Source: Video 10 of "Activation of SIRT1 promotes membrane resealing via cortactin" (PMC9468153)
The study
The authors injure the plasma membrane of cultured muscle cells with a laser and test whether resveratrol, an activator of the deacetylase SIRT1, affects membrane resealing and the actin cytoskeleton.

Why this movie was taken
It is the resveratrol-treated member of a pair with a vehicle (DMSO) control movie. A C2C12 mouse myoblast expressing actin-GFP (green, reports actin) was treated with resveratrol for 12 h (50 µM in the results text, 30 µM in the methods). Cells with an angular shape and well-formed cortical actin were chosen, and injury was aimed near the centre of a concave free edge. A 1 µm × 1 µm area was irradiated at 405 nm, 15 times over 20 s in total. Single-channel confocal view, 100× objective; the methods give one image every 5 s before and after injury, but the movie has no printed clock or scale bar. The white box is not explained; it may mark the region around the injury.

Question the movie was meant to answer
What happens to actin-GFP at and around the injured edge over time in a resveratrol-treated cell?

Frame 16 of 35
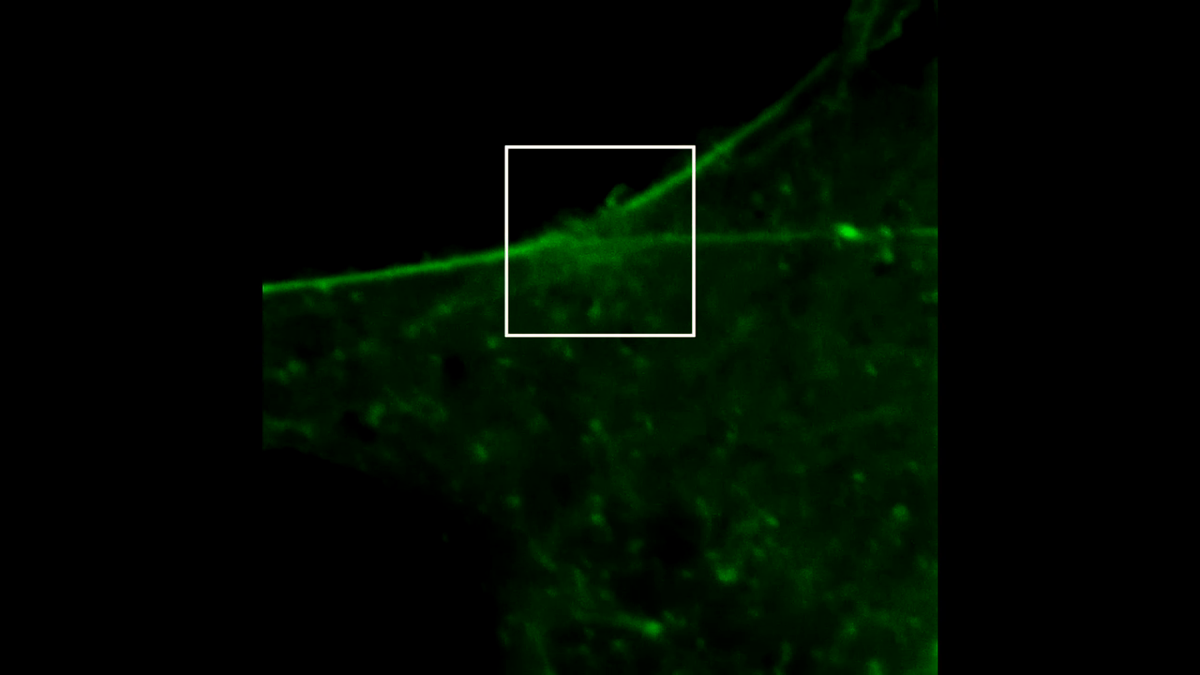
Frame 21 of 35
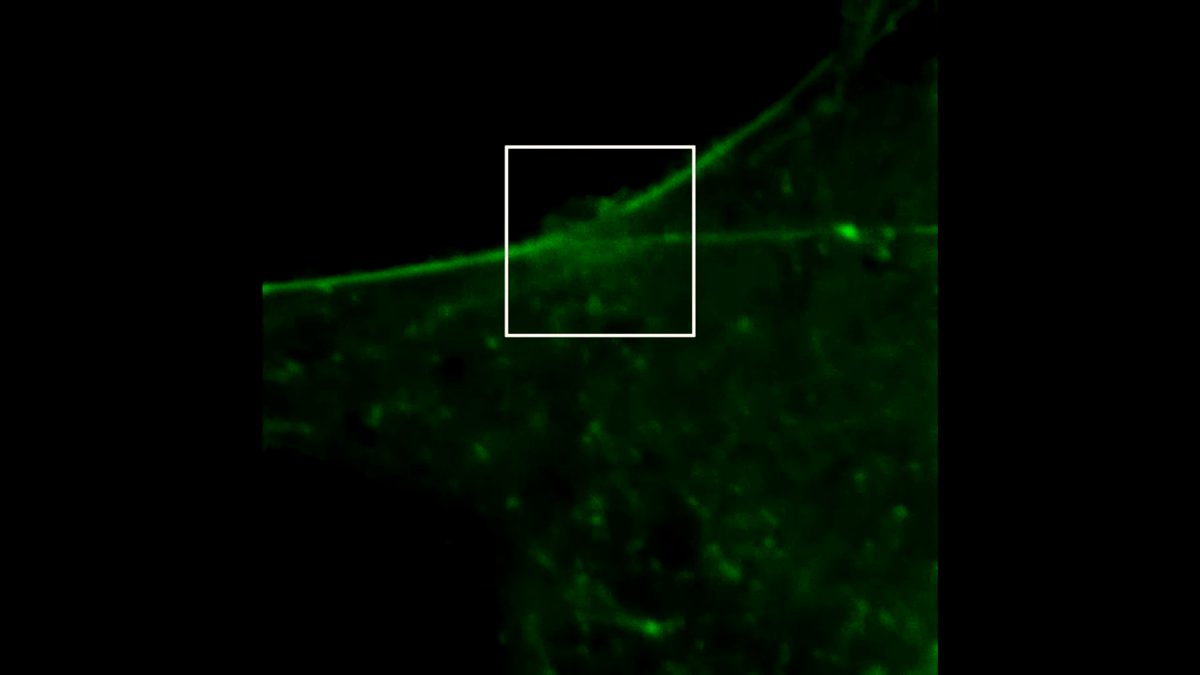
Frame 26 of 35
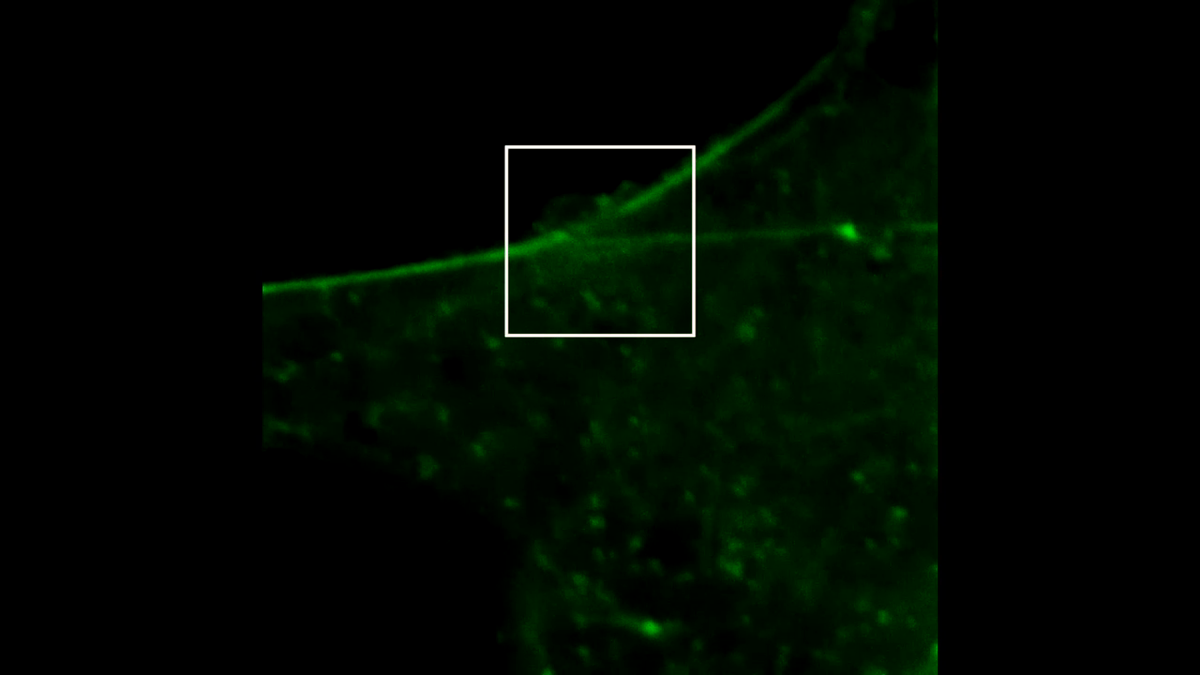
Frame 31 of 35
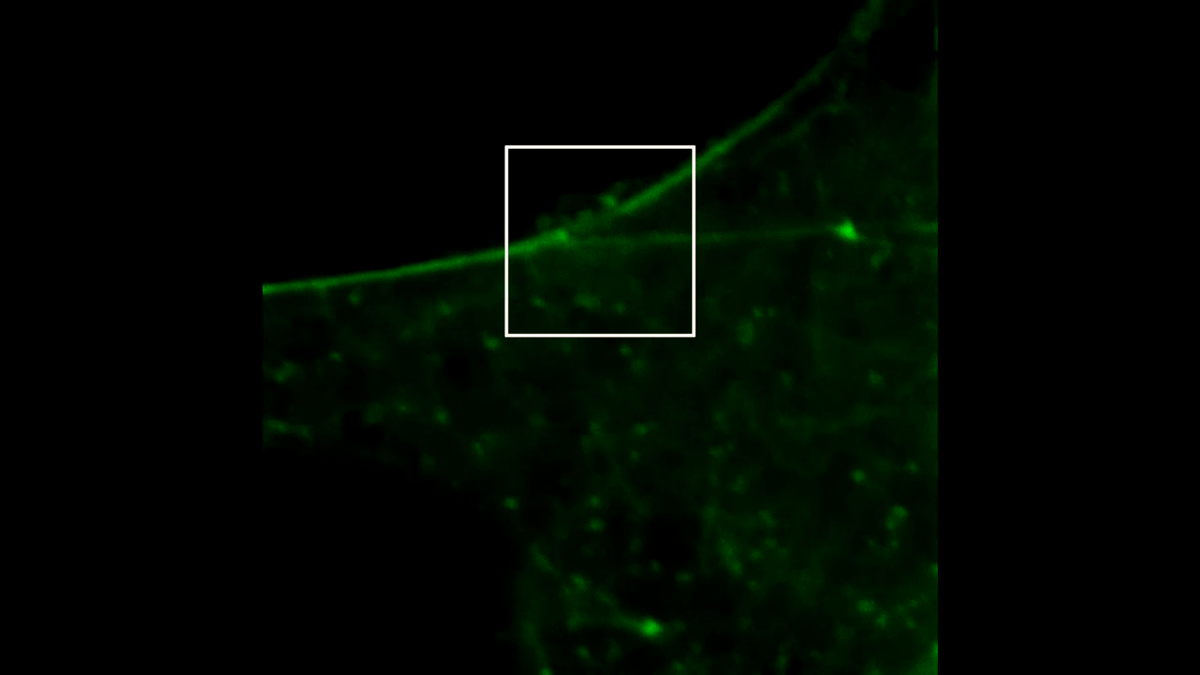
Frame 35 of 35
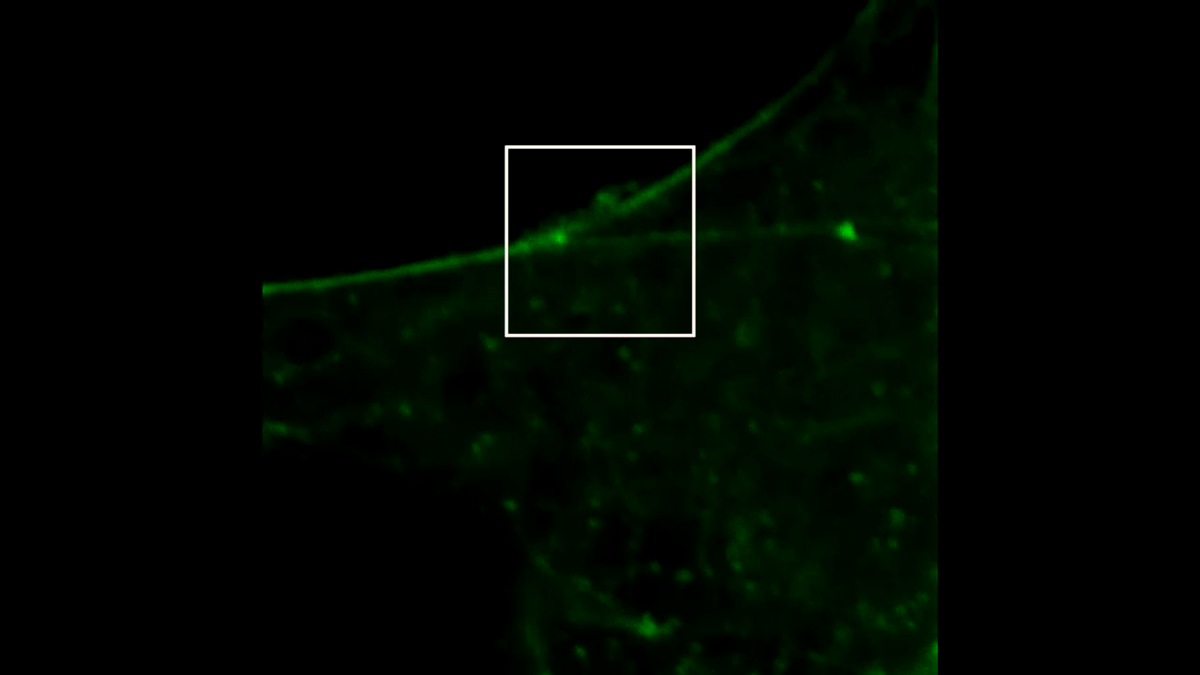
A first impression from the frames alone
A slow-growing, fast-collapsing bulge emerges through the break in the cable. A faint rounded veil with a dim interior grows through the interrupted stretch, laps over the inner-fibre stump, is largest near frames 28-29 and halves in area between frames 31 and 34. Growth takes over 50 s and collapse about 15 s at the nominal 5 s interval, the reverse of the usual fast-expanding, slowly retracting bleb. A row of knobs condenses near its base before the collapse. Inference: it may be a ruffle folding back, a bleb restrained by repair actin, or membrane being enclosed for removal at the wound. A repair role is a guess.

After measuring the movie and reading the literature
Ruffle-like bulge at a laser-cut muscle cell edge
In one muscle cell whose edge cable was cut by laser, a thin rounded bulge grew out through the gap and shrank back, and its apparently sudden collapse is probably exaggerated by uneven time spacing of the movie's last frames.

Two tests that matter most could not be run: there is no membrane marker or z-stack to say what the bulge is, and no acquisition timestamps to fix its speed. What follows rests on one bulge in one cell.

When the laser cuts the cortical cable of this resveratrol-treated myoblast, diffuse actin first fills the gap (frames 5-13). From about frame 14 a thin veil advances between the stumps. It becomes rounded, with an interior about half as bright as the cell body and a somewhat brighter rim, laps over the inner stump, and gives way to small knobs by frames 33-34. Its area rises from 142 px at frame 14 to 1354 px at frame 25, stays level to frames 30-31 and is 744 px at frame 34. Three thresholds agree on growth; the fall ranges from 15 to 40%. The bulge is therefore real, but 'halves' is not robust, and clipped background could hide a fading veil.

The slow-growth, fast-collapse claim assumes 5 s per frame. Here fluorescence loss per frame jumps from about 2% to 5 and 8% at frames 33-34. A late rise at the same frame numbers appears in all five actin movies measured, weakly in one. Separate cells should not agree on a video frame number, so uneven sampling is the likely cause. The stated 280 s also needs about 57 images, and the file holds 35. By this clock frames 31-34 span 25-49 s, against about 53 s for growth. Focus loss or coding artefacts could contribute, and up to a twofold asymmetry remains possible.

A folding ruffle or small lamella, one of the first reader's own options, is the best reading. A sheet at an uninjured corner of the same cell gains a bright rim and folds, and a hollow bulge grows at an uninjured tip in Video 13. These sites are corners and tips, so they are imperfect controls. By eye, 0 of 5 other wounds show a comparable bulge; none is another plain resveratrol cell, so no drug effect can be claimed. The cytochalasin movie is weak evidence, as an actin-poor bleb could be invisible. A bleb with reassembling cortex remains at about 25%. Repair or membrane enclosure is untested.

The paper already reports frequent small lamellipodium-like protrusions at the injury site and shows one in Figure S5. Figure 3a stops at 40 s in images and 120 s in the plot. Figures 1, 2, 4-7 and five supplement pages were not opened. Searches found no closer wound paper. What remains is a practical caution about reading kinetics from these videos.

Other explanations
1) Bleb with reassembling cortex, about 25%: rounded, dim interior, brighter rim; against: slow start, angular folding, knobs. 2) Membrane enclosure / macropinocytosis, about 5%: loops could close; no vesicle seen moving inward, no dye, so untested. 3) Focus drift of a pre-existing lamella, about 5%: thin spikes existed before injury, late 2-3 px drift, late dimming; against: gradual appearance. 4) Display noise: rejected for the growth (three thresholds), but black clipping and bleaching may hasten the apparent loss. 5) True fast collapse at 5 s per frame, about 15%: not excluded; timestamps are unavailable, and Video 18 shows the late change weakly.

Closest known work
PMC9468153 (source; opened): same cell type, injury and reporter, protrusion at the wound after actin accumulation, called lamellipodia. Left as new: only the hollow outline, regression and knobs, in one cell. PMC8042924 (opened at one passage): Rac1-activated lamellar ruffles, transient actin protrusions; no wound. PMC8355319 (abstract only): ruffles becoming macropinosomes; no wound. PMC4632591 (abstract only): bleb retraction by a reformed cortex. Repair-linked macropinocytosis is recalled from memory; searches did not return it.

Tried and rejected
Fixed-threshold edge finder was contaminated by the white box; redone inside the box with a bleach-scaled threshold. The 15 s collapse is disfavoured by the loss clock, whose weaknesses are: late focus loss and black clipping also lower intensity, early loss (f1-6) is steep, coding artefacts occur near f22, and Video 18 is weak. Folders for movies I had not opened were left unused. Seven literature searches found no closer paper on this wound structure.

